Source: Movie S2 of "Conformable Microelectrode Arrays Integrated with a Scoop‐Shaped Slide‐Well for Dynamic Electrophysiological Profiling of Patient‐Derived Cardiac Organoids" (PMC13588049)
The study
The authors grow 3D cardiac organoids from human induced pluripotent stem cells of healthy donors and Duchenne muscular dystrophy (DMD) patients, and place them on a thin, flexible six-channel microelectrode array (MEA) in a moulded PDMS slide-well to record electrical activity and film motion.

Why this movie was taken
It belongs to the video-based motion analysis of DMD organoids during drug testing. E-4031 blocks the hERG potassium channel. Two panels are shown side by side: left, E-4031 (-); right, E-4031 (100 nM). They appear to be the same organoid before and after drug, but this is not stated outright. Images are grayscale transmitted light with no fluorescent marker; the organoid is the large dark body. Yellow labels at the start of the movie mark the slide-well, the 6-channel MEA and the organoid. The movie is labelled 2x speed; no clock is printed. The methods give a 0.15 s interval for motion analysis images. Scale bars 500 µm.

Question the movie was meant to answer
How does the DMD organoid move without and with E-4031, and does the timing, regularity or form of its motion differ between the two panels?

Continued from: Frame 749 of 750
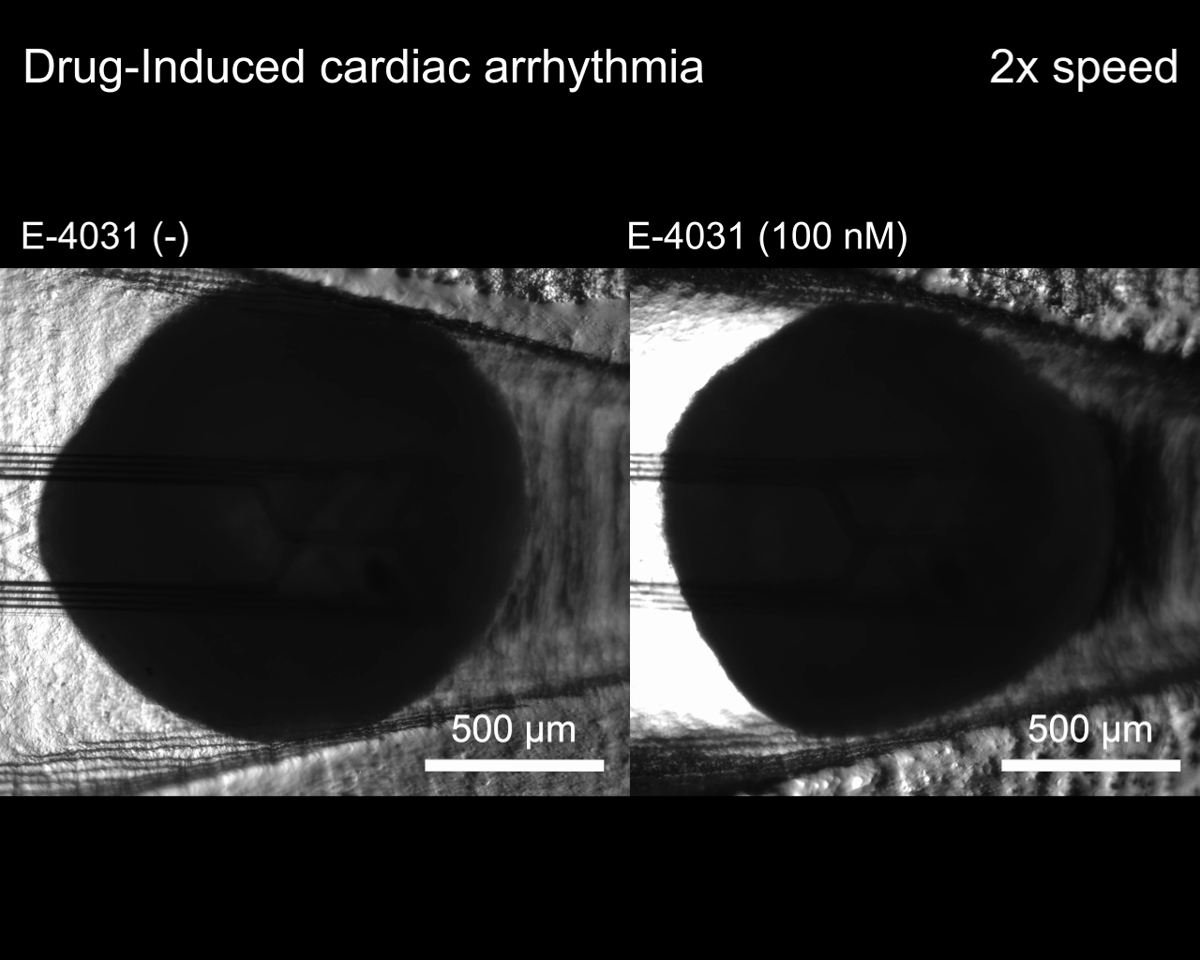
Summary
The DMD organoid is a coupled mass of cardiomyocytes. Action potentials presumably spread through gap junctions, release calcium and shorten the tissue, which pulls on the flexible film. Voltage and calcium are not visible.

Untreated, the tissue rests for long periods and begins four similar beats near frames 64, 282, 472 and 676, at gaps of about 218, 190 and 204 frames. Each draws the lead-side margin in by about 30 to 40 µm and darkens the film beyond the far end. At half depth they last about 12, 15, 15 and 17 frames.

With E-4031, the organoid beats continuously. From frame 29 it starts 23 contractions about 32.6 frames apart (range 30 to 38). Each draws the lead-side margin in by about 10 to 16 µm, darkens the film, and lasts about 16 frames at half depth. The film keeps lightening until the next beat, with no flat rest. Two releases hesitate, near frames 5 to 9 and 309 to 315.

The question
The movie answers this clearly for rate. Without E-4031, the organoid beats slowly with long rests (64–100, 282–310, 472–500, 676–710). With 100 nM E-4031 it beats about six times faster and moves about a third as far (for example onsets near 92, 122, 156, 187 and 220, and near 684, 715 and 748). Neither panel is clearly irregular: gaps vary by about 6 to 7% in both. Contractions are not evidently longer, but they fill about half of each cycle instead of less than a tenth. This is a fast, fairly steady rhythm, so "arrhythmia" here means tachyarrhythmia. The drug as its cause rests on the labels: whether it is the same organoid, the time after dosing and a vehicle control are not shown.

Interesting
First, IKr block might be expected to slow beating, yet this tissue speeds up. E-4031 has depolarised human iPSC-cardiomyocyte clusters and raised their firing rate [PMC3396384], and E-4031-treated 3D cardiac tissue has shown tachyarrhythmia with spiral re-entry [PMC5715012]. I am confident of the rate and unsure of the mechanism. Activation maps from the six channels, or optical voltage maps, would separate a focus from re-entry.

Second, each drug-exposed beat is small. Short filling time for calcium stores, partial activation or a different placement could explain this; confidence in the cause is low. Pacing the untreated organoid at the same rate would show how much is due to rate alone.

Third, the untreated contraction may lengthen over the recording, and the drug-exposed releases twice hesitate. The hesitations could be aftercontractions, but they are near the limit of the frame timing. Faster imaging with field potentials at fixed focus, before drug, during exposure and after washout, would test both.

